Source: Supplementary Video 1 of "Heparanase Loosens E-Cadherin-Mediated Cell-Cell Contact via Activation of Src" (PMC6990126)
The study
The authors ask whether heparanase, an enzyme that cleaves heparan sulfate, affects cell-cell contacts and cell movement in cultured human carcinoma cells. They either overexpress it or add purified latent heparanase protein to the medium.

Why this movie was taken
It appears to be the untreated control for a companion movie in which latent heparanase (1 µg/ml) is added; the caption of this one mentions no addition. T47D human breast carcinoma cells (20,000 per well of a 6-well plate) were grown for 24 h in complete medium, then serum starved for 6 h before filming. Single panel, greyscale transmitted light (looks like phase contrast; the paper does not say), no fluorescent marker described. One representative field, imaged every 10 min for a stated 18 h; the file has 122 frames, which at 10 min would be about 20 h, so exact timing is uncertain. No clock or scale bar is visible in the frames shown.

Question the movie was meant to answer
How do T47D cells and their colonies behave over time in shape, cell-cell contact and movement without added heparanase?

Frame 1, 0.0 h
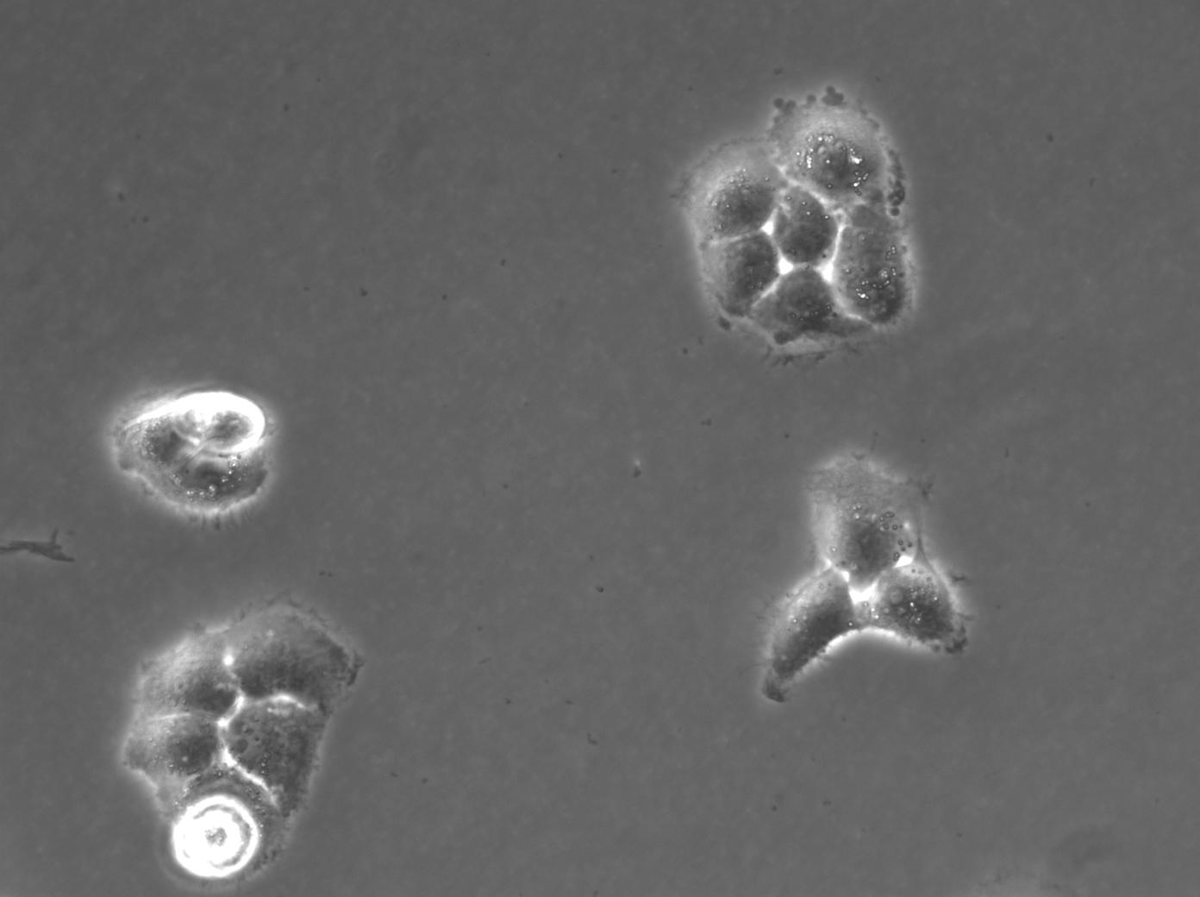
T47D cells are luminal breast carcinoma cells that keep much of their epithelial character: in other work they make E-cadherin, which ties neighbours together and links their actin cortices, so they tend to live as islands rather than as lone migrating cells. Each island balances cohesion and cortical tension against adhesion and spreading on the dish, where integrins act along with heparan sulfate proteoglycans such as syndecans. Heparanase trims those heparan sulfate chains, and it also has functions that need no cutting, such as promoting adhesion and spreading [PMC2405934]. This apparently untreated field shows what the cells do on their own, with serum growth factors withdrawn.

At the start, the cells already sit in four separate islands of about three to six cells. Neighbours press together along straight borders, leaving small bright clefts where several cells meet, so contact is extensive but not sealed everywhere. Outer cells spread thin margins bearing short spikes, either filopodia or retraction fibres; a single frame cannot tell which. In the trio, the smoothly concave free edge between two cells suggests contractile tension. One very refractile, round cell sits over flat cytoplasm at the end of the lower-left island; it could be in mitosis, dying or loosely attached, and one frame cannot separate these. Another thick cell is partly rounded in the small compact island above it.

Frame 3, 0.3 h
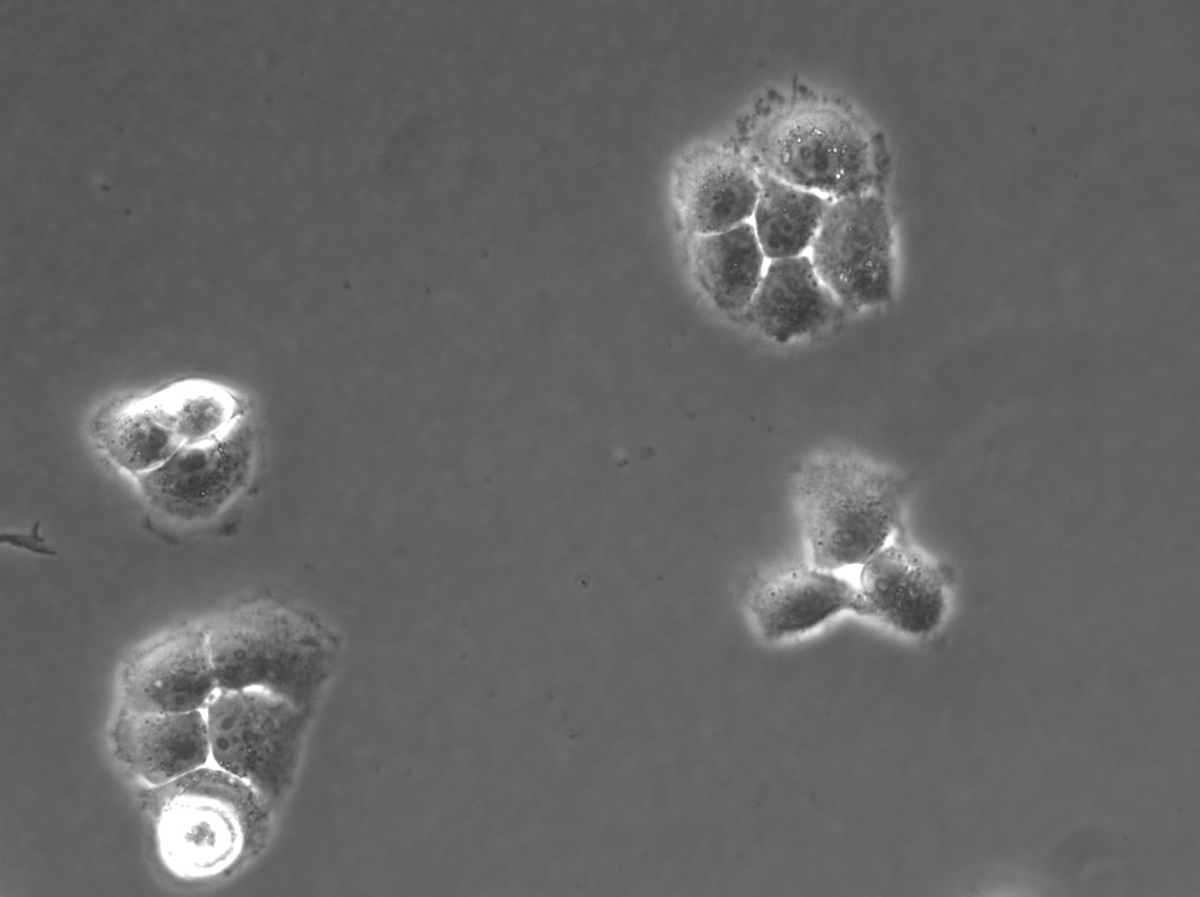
The islands hold together while their free edges remodel within minutes, so cell-cell adhesion appears to outlast grip on the dish. In the trio, the lower-left cell pulls in its long pointed tail, mostly in the second half of the interval, and becomes a short oval still attached to its partners. Its neighbour rounds up at its outer end too, and the concave edge between them shortens into a notch. That fits actomyosin contraction overcoming weakened integrin adhesions at the tip, though neither is visible here.

In the six-cell island, the lower cell withdraws the spiky skirt it had spread, leaving a smoother border. In the smallest island, the left cell throws out a broad ruffled margin, then partly draws it back: protrusion without net advance. Its borders now separate three cells clearly, but seams look sharper everywhere, so a focus shift may contribute. The round cell has neither divided nor flattened, so mitosis remains unconfirmed.

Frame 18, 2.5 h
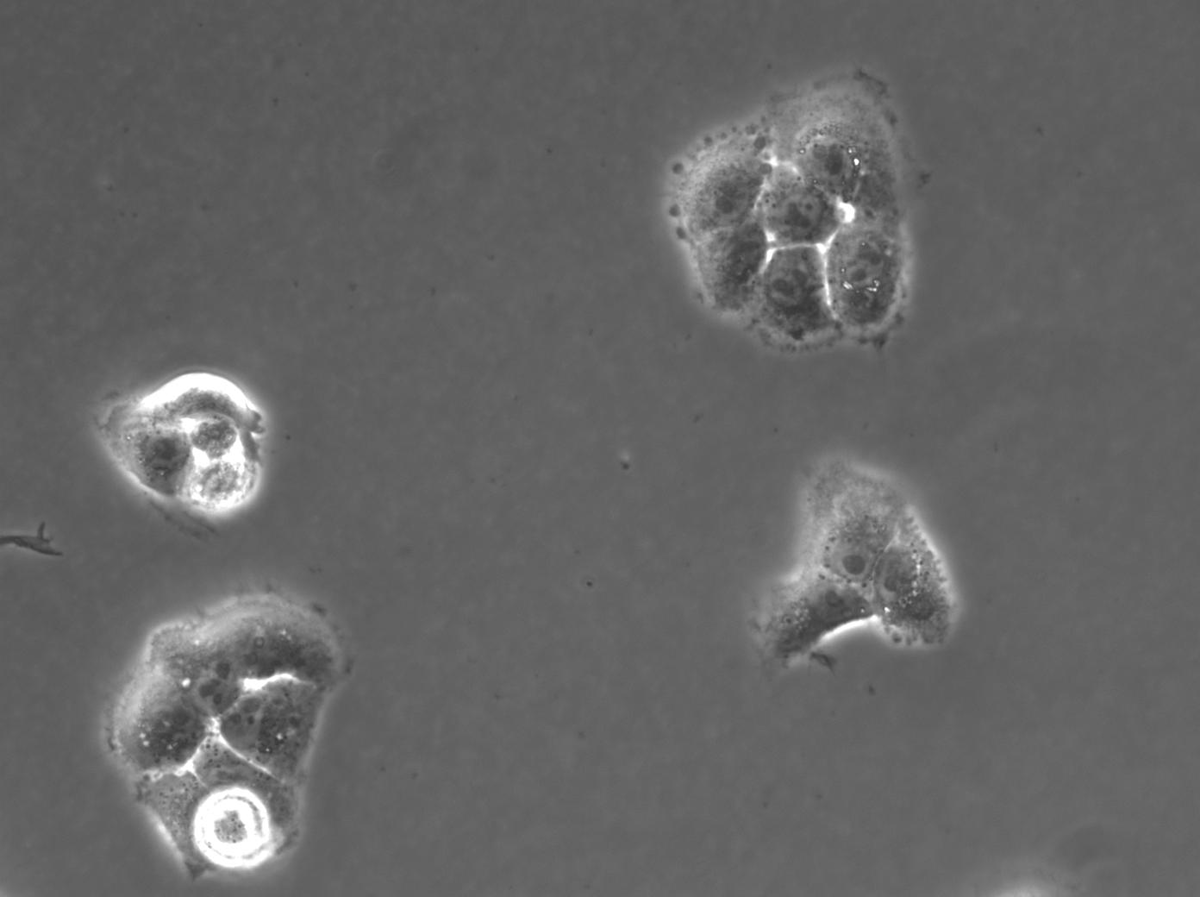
Two islands each gain a cell by division without losing cohesion. In the lower-left island, the flat cell under the refractile one rounds from 0.6 h and stays a smooth sphere to 0.9 h, while the refractile cell is pushed outward beside it. It becomes two violently blebbing masses at 1.0 h and two smaller bodies by 1.2 h, and spread cytoplasm lies there again by 1.5 h. That is mitotic rounding, cytokinesis and respreading within about an hour. The refractile cell persists unchanged, so prolonged rounding, poor attachment or death remains possible for it.

In the smallest island, the lower-right cell draws in its margin by about 1.8 h and is a sphere from 2.1 to 2.4 h. By 2.5 h two smaller bodies fill its place, still pressed against their partners, which fits cytokinesis although no chromosome plate is resolved.

The trio closes its central cleft as its cells flatten together, and its lower-left cell extends again, so the earlier retraction was reversible. The six-cell island's top cell also flattens and spreads outward. No island sheds a migrating cell.

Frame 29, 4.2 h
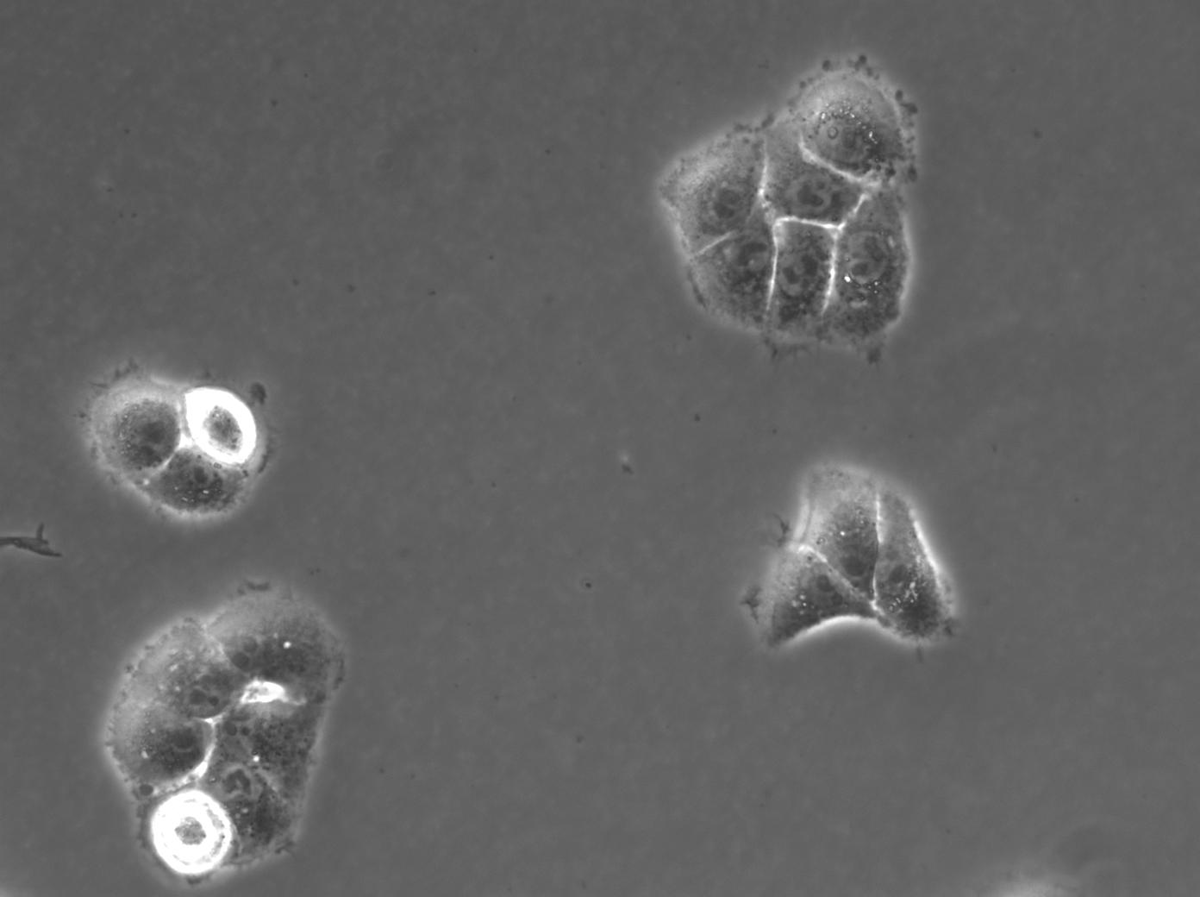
The islands settle new daughters while staying whole. In the smallest island, the upper daughter flattens by 2.8 h along the island's right side and puts out a dark, ruffled edge, while its sister stays round until about 3.0 h and flattens by 3.3 h. The old upper cell then rounds into a refractile oval by 3.3 h and stays so, perhaps entering mitosis or simply contracting. Flat margin shows beyond it, probably the first daughter's, so only three cell bodies are easy to count although four are likely present.

In the lower-left island, the refractile cell shifts to the corner by about 3.1 h as a nucleated flat cell gathers beside it. A thin seam between them at 3.7 h suggests the second daughter lies partly beneath the refractile cell. That cell has shown no division in over 4 h, which favours mitotic arrest, poor attachment or early death over normal mitosis.

The six-cell island's bright clefts narrow into thin seams as neighbours press together, while its top cell bulges outward but stays joined. The trio's lower-left cell stretches a tail by 3.1 h and shortens it by 4.2 h, probably another adhesion-contraction cycle.

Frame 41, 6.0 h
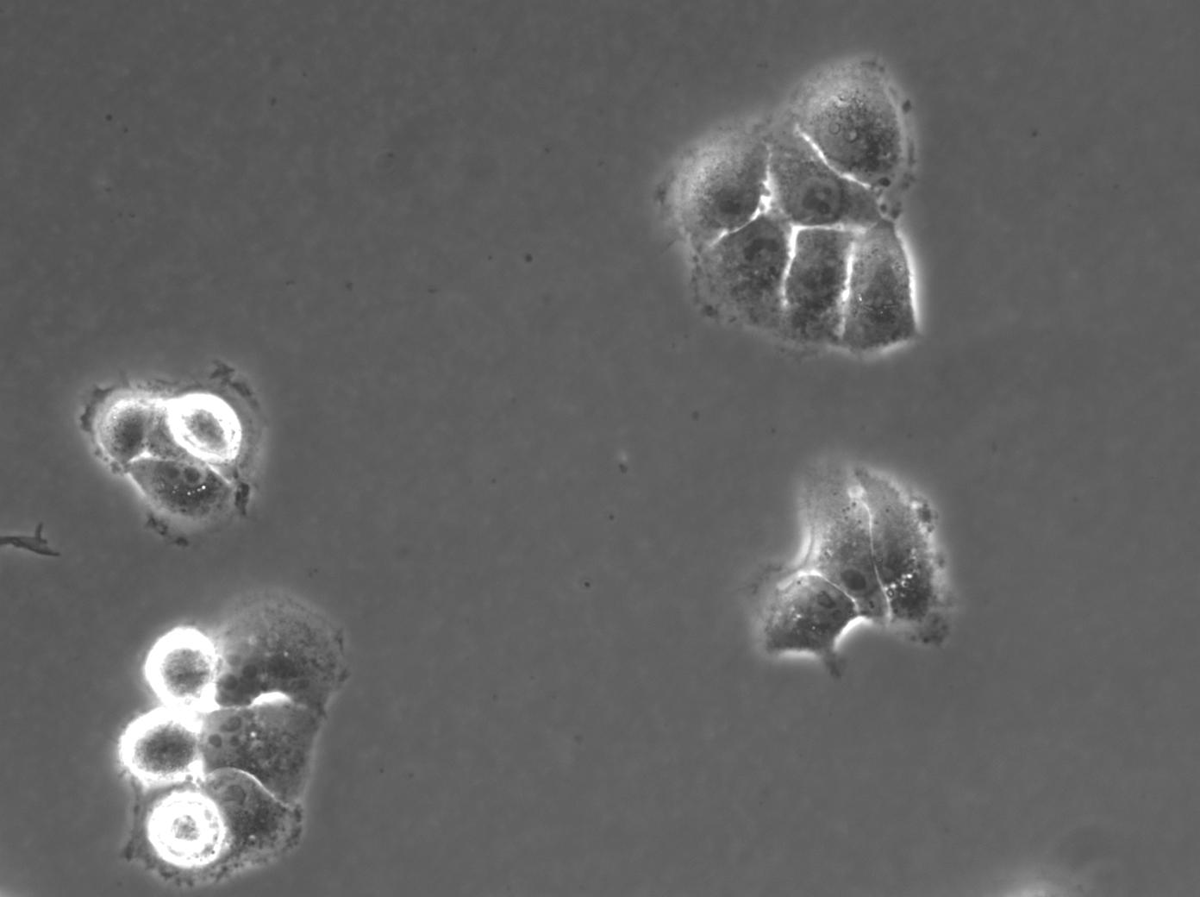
The smallest island gains another cell by division. Its flat left cell rounds within about 20 min by 4.8 h, stays spherical at 5.1 h, and is two blebbing bodies by 5.2 h. By 5.5 h two smooth bodies sit side by side and begin flattening against their partners, the inner one slipping between its sister and the oval cell, where their shared border is hard to follow at 6.0 h. Rounding to division takes about half an hour, a normal mitosis, whereas the neighbouring oval cell has stayed rounded since 3.3 h, long for one.

In the lower-left island, two adjacent flat cells round up, the upper leading at 5.7 h and both spherical by 6.0 h. They may be sisters entering mitosis nearly in step, though shared contraction is possible. Both stay attached, so rounding costs them spread area more than cohesion. The older refractile cell still has not divided.

The trio's lower-left cell repeats its tail cycle, extending by 4.8 h and shortening by 5.7 h. The six-cell island's seams widen again in places, so their earlier narrowing was reversible.

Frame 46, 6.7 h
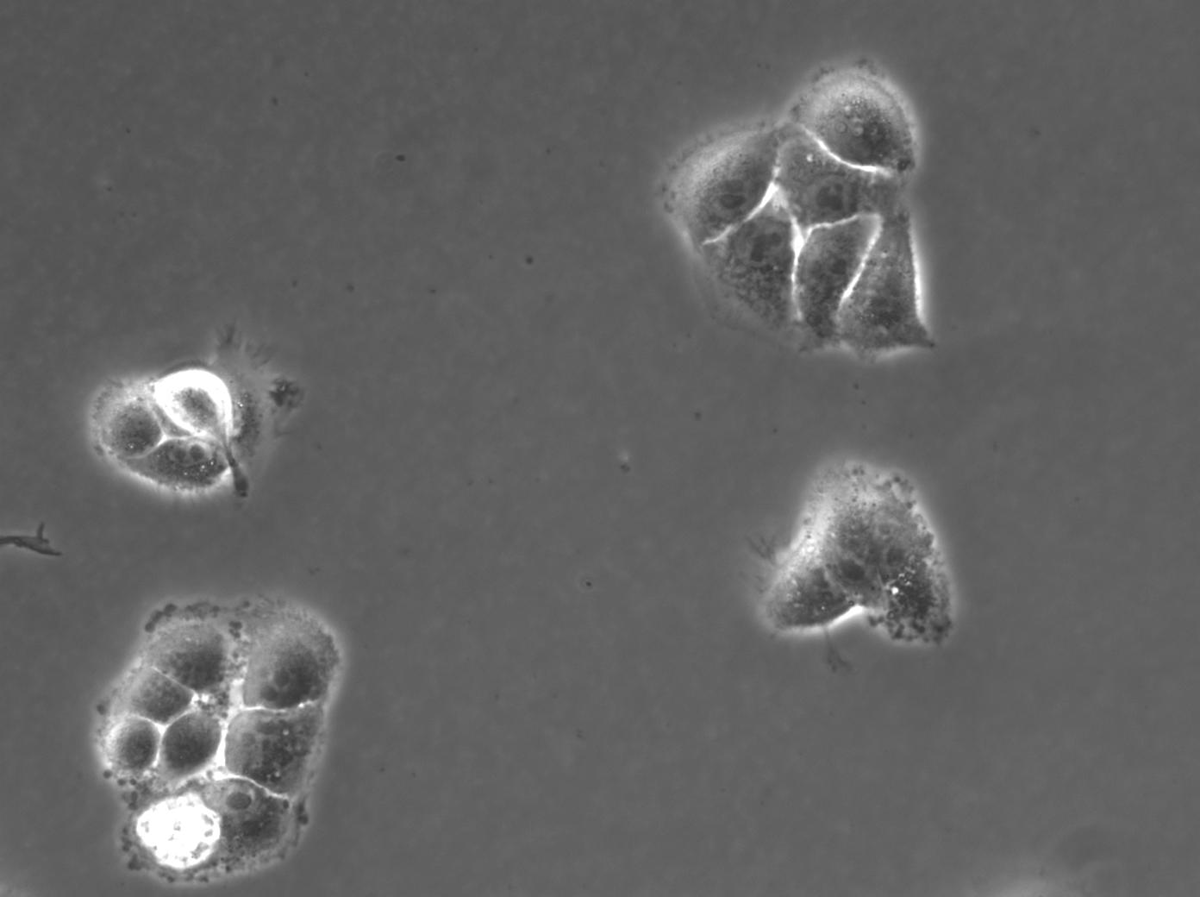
Two cells in the lower-left island complete division, confirming that their paired rounding was mitotic entry. The upper cell, which rounded first, splits by 6.1 h into two blebbing bodies that flatten by 6.4 h; the lower follows at 6.4 h, and its daughters flatten by 6.7 h. The blebs probably reflect cortical pressure during cytokinesis. All four daughters respread within the island and form sharp borders, so division adds cells without scattering them, even without serum.

The older refractile cell instead turns abruptly from a smooth ringed sphere to a lumpy mass at 6.1 h and stays so without dividing, favouring death, although failed mitosis is possible.

In the smallest island, three cell bodies are clearly bordered. The inner daughter of the latest division now lies largely under the oval cell, and a thin sheet beyond it is probably the daughter of the first division. The oval cell draws into a teardrop, its narrow tail probably still anchored.

The trio's bright seams fade by 6.7 h while those elsewhere remain sharp, suggesting closer apposition or overlap. Its lower tips extend, then retract, leaving thin fibres below the lower-left cell.

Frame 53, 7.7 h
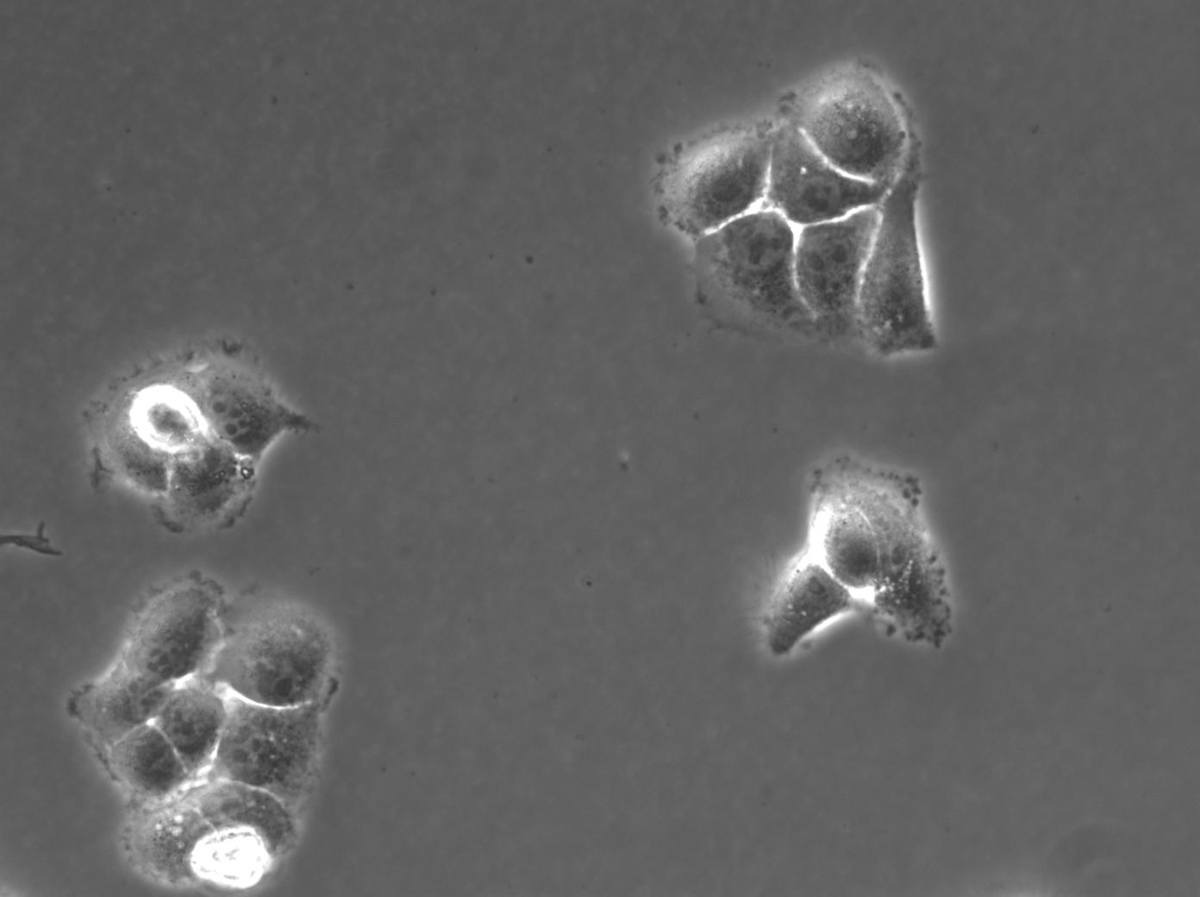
The new daughters in the lower-left island are settling back into interphase as members of the sheet. They spread and their borders lengthen and shift, while nuclei with dark nucleoli become easier to see, consistent with nuclear reassembly. A gap opens among them around 7.0 h and narrows to bright seams by 7.7 h, so neighbours reseal as they spread. The refractile cell crosses the island's lower end and uncovers two flat cells joined along a thin seam by 7.6 h, probably the sisters born near 1.0 h. Bright vesicles appear in the left one from 7.4 h, about an hour after the refractile cell turned lumpy; it may be taking up fragments, though its own vesicles would look the same. The refractile cell is probably loosely attached and dying, carried or displaced rather than crawling.

In the smallest island, the sheet beyond the oval cell shows its own nucleus by about 7.0 h, as expected for a daughter of the first division there. The oval cell keeps its tail until 7.6 h, then loses it by 7.7 h, leaving granules near the old tip; the anchorage probably gave way.

The trio's lower-left cell extends by 7.4 h and shortens by 7.7 h, as bright clefts reopen beside it. Its tight contact was therefore reversible, perhaps pulled apart by contraction. The six-cell island stays whole.

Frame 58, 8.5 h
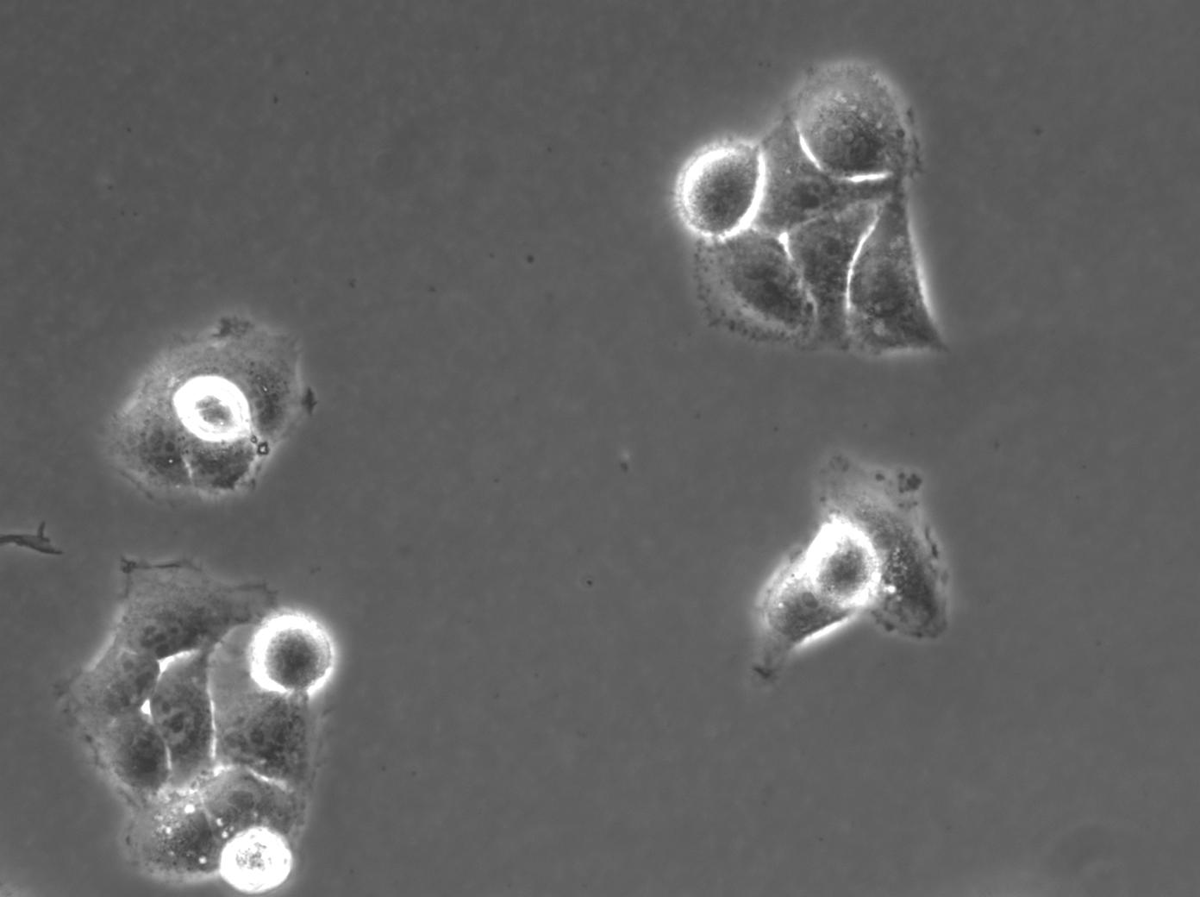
Two more cells probably enter mitosis, with the cortex tightening into a sphere as grip on the dish is released. The upper-right cell of the lower-left island thickens by 8.3 h and is spherical by 8.5 h; the left cell of the six-cell island rounds abruptly in that same last step. Both stay against their neighbours, but neither has divided yet. Beside the first, thin cytoplasm now fills the vacated space, apparently the cell below spreading in, so neighbours may keep the sheet closed around a rounded cell.

The trio's central cell rounds more gradually from about 8.0 h, so contraction is as plausible as mitosis, while its lower-left partner keeps cycling its tail.

In the smallest island, the oval cell moves to the centre by 8.0 h and stays refractile as flat cells spread around it. It has probably lost most of its footing and sits partly on top of them; after five hours, normal mitosis is unlikely. The older refractile cell has shrunk into a compact, granular sphere, strengthening the case for death.

